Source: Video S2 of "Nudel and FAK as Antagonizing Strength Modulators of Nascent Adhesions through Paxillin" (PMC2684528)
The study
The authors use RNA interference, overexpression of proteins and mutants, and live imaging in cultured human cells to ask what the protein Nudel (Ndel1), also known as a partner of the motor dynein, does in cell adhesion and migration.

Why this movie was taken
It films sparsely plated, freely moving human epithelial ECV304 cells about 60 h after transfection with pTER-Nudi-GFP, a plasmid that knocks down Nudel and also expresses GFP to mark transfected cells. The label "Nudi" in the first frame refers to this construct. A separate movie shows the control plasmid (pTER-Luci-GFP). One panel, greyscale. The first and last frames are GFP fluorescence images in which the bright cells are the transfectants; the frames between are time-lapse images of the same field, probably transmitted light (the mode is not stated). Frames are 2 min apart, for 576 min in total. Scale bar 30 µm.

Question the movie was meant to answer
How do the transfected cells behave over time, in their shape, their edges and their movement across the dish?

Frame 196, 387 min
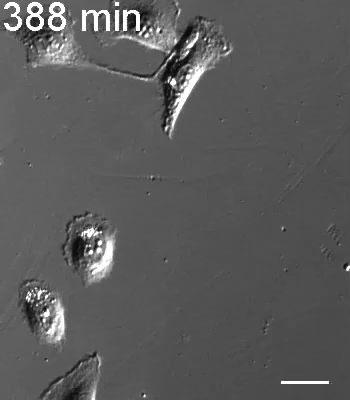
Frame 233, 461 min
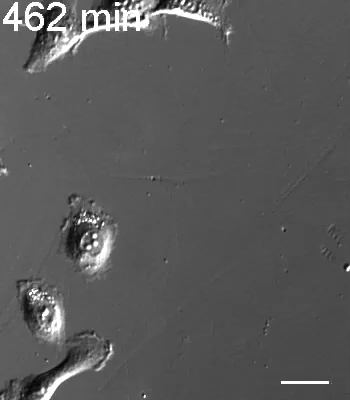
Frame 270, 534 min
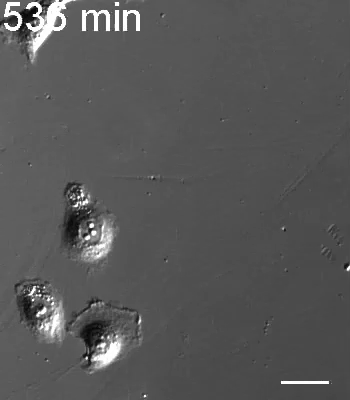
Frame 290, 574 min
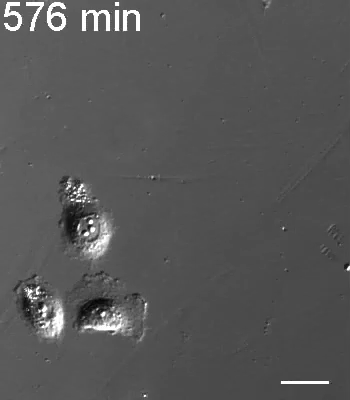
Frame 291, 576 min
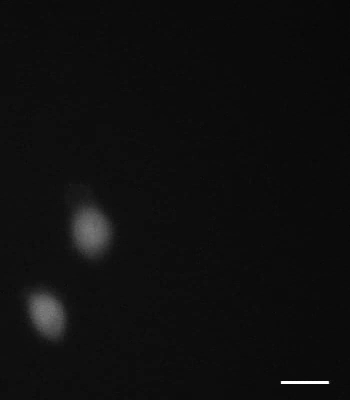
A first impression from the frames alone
The front becomes a necked, organelle-packed knob instead of an organelle-poor lamella. Seen: from about 493 min the front protrusion narrows behind its tip and fills with bright granules, while the nucleus stays in the rounded body behind. The knob lasts to the end and is barely visible in the closing GFP image. Known: leading lamellae normally exclude most large organelles. Inference: organelles may be driven into the front faster than the nucleus and bulk cytoplasm follow, so cargo position and nuclear position come apart. If thin, the knob could also be dim in GFP for purely geometric reasons. It may be a specific Nudel/dynein phenotype distinct from weak adhesion.

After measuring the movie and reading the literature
Granule cluster outruns nucleus in one cell
In one of two filmed cells lacking the protein Nudel, a cluster of granules that sat just ahead of the nucleus from the start moved forward faster than the nucleus and filled a narrow lobe at the cell front, where it stayed for the last 75-80 minutes; the cause was not tested.

What was not tested comes first: no organelle marker, rescue, height measurement or adhesion image exists for this cell, so cause and mechanism are open. Repetition could be checked and went against a general phenotype: 1 of 2 knockdown cells here, 0 of 2 in Video S4.

The event itself is real in that one cell. For the last 75-80 minutes a narrow front lobe is crowded with granules, with a granule-poorer stretch between it and the nucleus. The granules can be followed from beside the nucleus, and the closing GFP image outlines the lobe at about 8% of the body's peak, so debris is unlikely. Drift is at most 0.3 px and nucleoli stay sharp.

The story of its formation differs from the reader's. The granules do not appear at 493 min; they lie ahead of the nucleus from frame 2. Up to frame 195 they move more slowly than the nucleus, and the gap shrinks from 13 to 10 um. After frame 200 they outrun it by 1.6 to 2.7 times, and the gap grows to 22.5 um by frame 288. A granule-poor margin leads them, slows around frame 230, and granules stream in near frame 250. The less reliable tip trace shows only a short pause, then renewed advance with the granules inside. So late motion is partly carriage with the front. The neck is modest and unmeasured.

The reader's inference that granules reach the front faster than the nucleus follows is supported for this interval in this cell. The suggestion of a specific Nudel or dynein phenotype is not. The control, Rac and FAK movies show no matching event in sampled frames; their other treatments make them weak comparisons. One look-alike on an unlabelled cell in Video S6 is probably debris.

The paper prints the end state in Figure 1A without marking it; no passage I retrieved mentions granules at the front. The nearest opened paper, a review, reports organelle dispersal and nucleus-centrosome separation after Nde1/Ndel1 loss. What is left as new is one compact cluster filling one front lobe.

My reading (about 55%) is forward movement of a front-biased cluster while the nucleus lags. Passive flow (20%) and a dynein defect (10%) remain. Lysosome and microtubule markers, with counts across knockdown, control and rescue, would decide.

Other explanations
1. Passive flow or squeezing of cytoplasm into the lobe. About 20%. For: abrupt streaming at 249-253, after which granules and front advance together. Against: forward drift already from about frame 200, before streaming.
2. Specific loss of Nudel-dependent dynein pull on organelles. About 10%. For: Nde1/Ndel1 loss disperses Golgi and acidic organelles (review). Against: 1 of 4 knockdown cells; cluster stays compact; granules lagged the nucleus before frame 200 in the same knockdown cell. No marker, no rescue. The paper's dynein tests (Figure S2) concern migration, not organelle position, so they do not exclude it.
3. Dying bleb or fragment. About 6%. Against: nucleus, nucleoli and GFP intact to the end, 75-80 min persistence; later death cannot be seen.
4. Debris stuck to the front. About 4%. For: the S6 look-alike. Against: granules followed from beside the nucleus; lobe in the GFP outline.
5. Focus or optical artefact. About 3%. Against: sharp nucleoli, no drift.
Remainder, about 2%: none of these.

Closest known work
Nearest opened: PMC9041303 (passages), a review: Nde1/Ndel1 depletion raises nucleus-centrosome distance in neurons, mildly disperses Golgi in HeLa/HEK293T and reduces lipid droplet movement; antibody block disperses acidic organelles. Same: protein family, organelle and nucleus positions coming apart. Left as new: only that in one epithelial cell a compact, front-biased granule cluster, not dispersed, filled a front lobe.
PMC2684528 (source, passages and figures): same cell shown; granules not discussed in what I read.
Not opened, search abstracts only: PMC12307229, leukocytes in dense environments keep the nucleus behind centrosome and organelles (same order of parts, different setting); PMC3240744, Arl8/SKIP/kinesin-1 move lysosomes outward (possible route); PMC13703789, peripheral lysosomes restrain protrusion (here the front slowed before the granules arrived and advanced after).

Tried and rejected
Automatic masks, tip position and neck width: masks ran into compressed background; the tip and width numbers there are discarded. The tip trace of a check is threshold-limited but plausible; it weakened my earlier wording of a stalled front, now dropped. Granule counts across movies: contrast, crop and cell edges differ, not comparable. S6 granular cluster as a control repeat: rejected, as it appears suddenly on dividing cells and looks like a surface cluster, though this is a judgement by eye. S5 left-edge cluster: isolated frames, cut by the border, not used.

